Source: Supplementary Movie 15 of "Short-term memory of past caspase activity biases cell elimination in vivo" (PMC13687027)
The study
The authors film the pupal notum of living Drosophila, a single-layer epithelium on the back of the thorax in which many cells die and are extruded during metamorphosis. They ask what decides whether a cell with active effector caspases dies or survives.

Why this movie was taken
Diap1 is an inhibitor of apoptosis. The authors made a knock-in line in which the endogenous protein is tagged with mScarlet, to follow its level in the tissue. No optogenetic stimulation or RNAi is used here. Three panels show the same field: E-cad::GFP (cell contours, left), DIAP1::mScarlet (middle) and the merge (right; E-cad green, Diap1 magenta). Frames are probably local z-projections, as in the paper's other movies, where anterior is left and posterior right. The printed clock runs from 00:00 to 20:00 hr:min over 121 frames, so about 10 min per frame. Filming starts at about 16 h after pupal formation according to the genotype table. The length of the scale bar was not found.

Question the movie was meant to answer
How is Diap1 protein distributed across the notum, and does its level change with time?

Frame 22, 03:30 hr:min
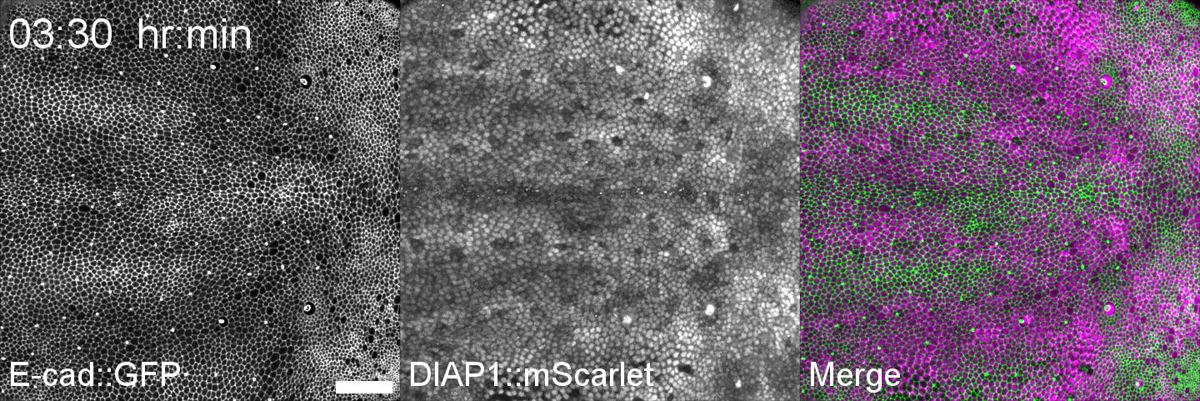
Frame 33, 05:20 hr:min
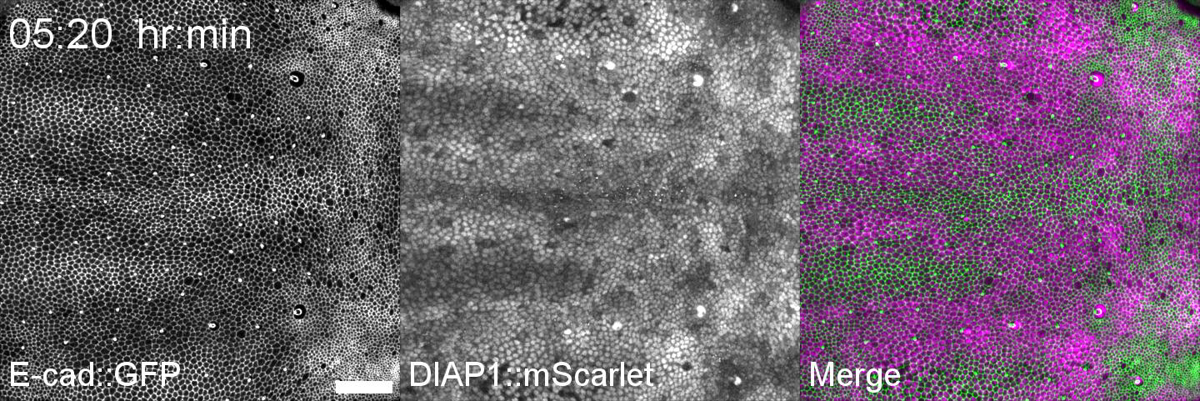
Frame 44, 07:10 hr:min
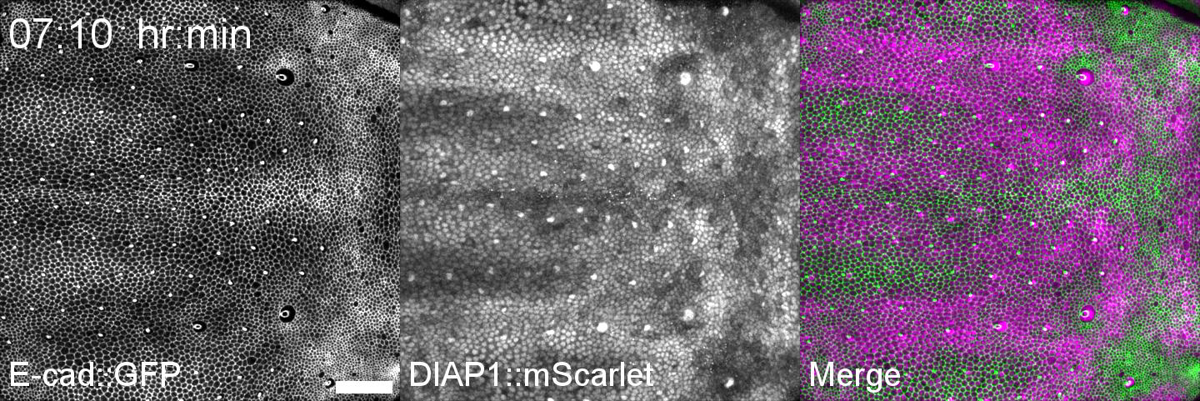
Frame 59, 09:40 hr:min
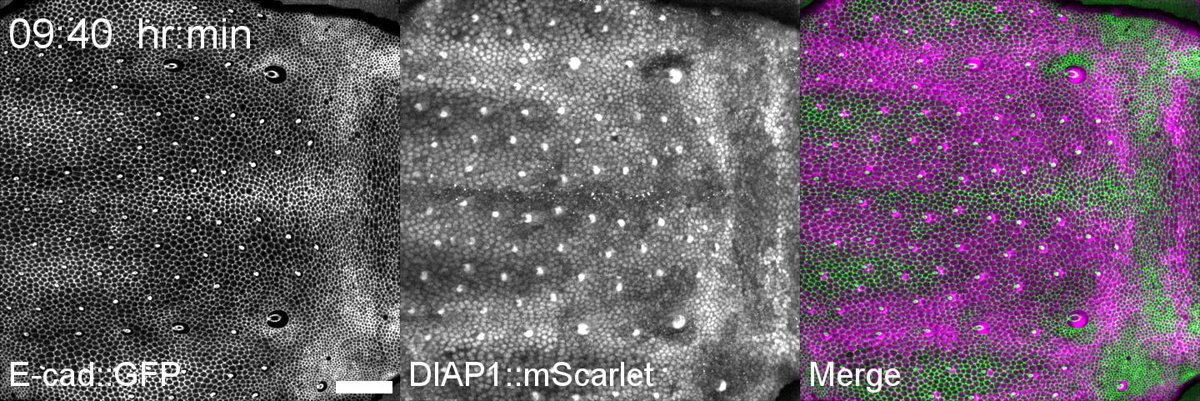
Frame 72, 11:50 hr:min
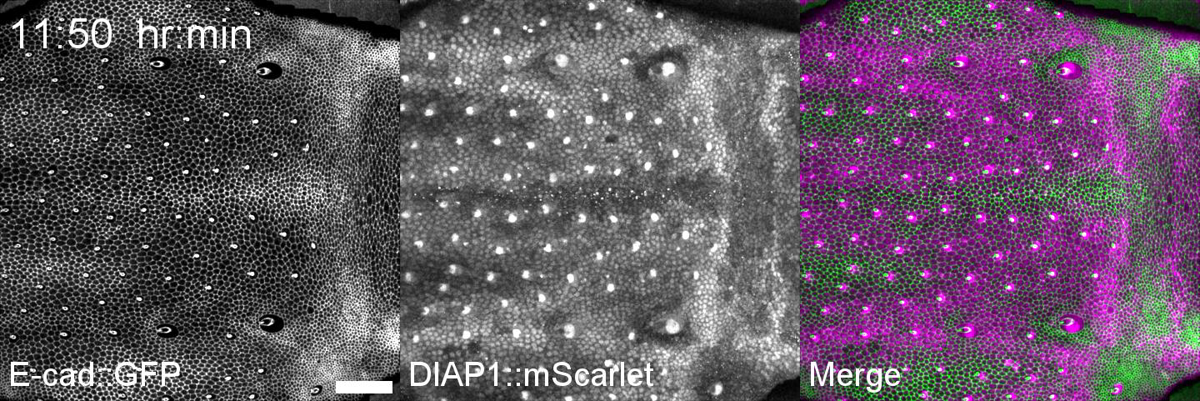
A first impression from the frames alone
Transient bilateral low-Diap1 bands that could mark a patterned cell identity, possibly flight-muscle tendon territory. Frames: two bands become distinctly Diap1-poor by about 03:20-05:20, stay sharp to about 10:00 and then weaken from the back, with anterior remnants later. The rows between them and the midline regain signal meanwhile, so bleaching alone fails. Notes: no similar pair of stripes is seen in the authors' caspase-sensor movie, so low Diap1 here does not simply predict caspase activity. Established: the notum contains discrete tendon-precursor domains where flight muscles attach. Inference: the bands could be such domains or another prepattern that sets Diap1, with low upstream death signals keeping the cells alive.

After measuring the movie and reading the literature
Paired low-Diap1 bands in the fly's back
In one developing fly, two mirror-image strips of skin on the back, perhaps where flight muscles attach, show up to about one third less signal from the survival protein Diap1 than the skin beside them for about ten hours; a second fly did not show a clean pair.

What could not be tested comes first: no tendon marker, no z-stack and no constitutive nuclear reference exist for this pupa, and the only other Diap1::mScarlet pupa (Movie 16) shows several stripes but no clean pair. The claim therefore rests on two of two bands in one of two pupae.

In that pupa the observation is solid. Two mirror-image bands of anterior scutum dim relative to the rows beside them. The upper starts level, the lower slightly low. At about 5-7 h of filming, nuclei in both carry about 62-72% of the flanking signal, and a deficit persists to about 14 h. Three of four flanking rows brighten while both bands dim, so bleaching is not the cause.

Is it less protein, or nuclei out of plane? Bristle cells inside the bands stand out from background as strongly as those outside, though only four were found per band and raw lower-band peaks were dimmer early. Diap1 fine contrast is unchanged. Against this, visible nuclear peaks grow sparser in the bands by frame 51 although cell density does not fall, and tubulin and GC3Ai are also low at comparable places in other pupae. Plain attenuation is unlikely; a shift in nuclear depth remains a serious rival.

The first reading needs two corrections. The apparent retreat from the back is mostly forward tissue flow until frame 87; afterwards only the upper band retreats further. The midline recovers little.

What are the bands? My best guess, about even odds, is the flight-muscle attachment territory. Published Stripe domains a and b mark the anterior attachments of the dorsal longitudinal muscles and exclude macrochaetes but not microchaetes, the arrangement seen here; gaps between the trident's teeth are dorsal Stripe domains. Movie 14 shows paired anterior tubulin wedges, somewhat nearer the midline. Weaker points: late streaks also occur in an inner row, and the E-cad enrichment is absent from Movie 11.

In Movie 1 the caspase sensor is low, not raised, at about the matching distance from the midline, a coarse comparison between pupae. Deaths in the bands were not counted.

Supplementary Figs 6A, 6C and 6D display the bands, but the text read names only the midline and posterior edge. The nearest paper opened, PMC5871777, maps Stripe without Diap1. What is new is the description and timing of the bands; their identity and cause are untested.

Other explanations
1. Nuclear depth or cell shape, wholly or mainly (about 28%). For: fewer visible nuclear peaks in bands by frame 51; tubulin, GC3Ai and, late, GstD-GFP are also low at roughly matching lateral positions in other pupae; nuclei are not seen in the tubulin wedges. Against: bristle excess is not reduced, Diap1 nuclear contrast is unchanged, E-cad is brighter. That argues against plain attenuation, not against a shift of epidermal nuclei. This can coexist with tendon identity.
2. Another prepattern (Pannier, Iroquois, Wingless, Hippo), about 17%. No positive evidence here.
3. Caspase-driven Diap1 loss, about 3%. In Movie 1 GC3Ai troughs (31-38) fall at about the corresponding distance, below most lateral signal; different pupa, pnr-driven, and the trough runs further back, so a coarse test.
4. Bleaching or display scaling, about 2%: 3 of 4 flanking rows rise while both bands fall.

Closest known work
Nearest: PMC5871777 (opened): Stripe domains at flight-muscle attachments lie between the trident's teeth and repress pigment-gene reporters. Same: probably the same territory, lower signal inside it. Differs: pharate/adult, no Diap1.
PMC3988846 (passages opened): Stripe domains a-e, macrochaete exclusion; no Diap1 pattern in what I read.
PMC10151533 (passages opened): review of tendon origin; same.
PMC12992536 (passages opened): Hbs/Rst regional code for notum cell elimination; Diap1 only as an overexpression tool there.
PMC13687027 (source, opened): figures show the bands, text does not describe them.
Left as new: naming and timing the paired low-Diap1 bands, and the untested link to tendon territory. Searches in checks returned no such report.

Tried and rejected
- GstD-GFP (Movie 11) as a uniform reference: mosaic and midline-biased, so not decisive; its late lateral dimming leans towards the depth rival.
- Proteoflux (Movie 12): pulse gone by about 4 h; too early to test.
- Movie 16 mCd4: patchy and pnr-driven.
- A check failed (missing module).
- 'Weakening from the back' as expression change: mostly tissue flow to frame 87.
- 'Midline regains signal': small, with puncta.
- E-cad/Diap1 anticorrelation as a band mark: already -0.45 at frame 1.
- Not done: counting deaths inside the bands.

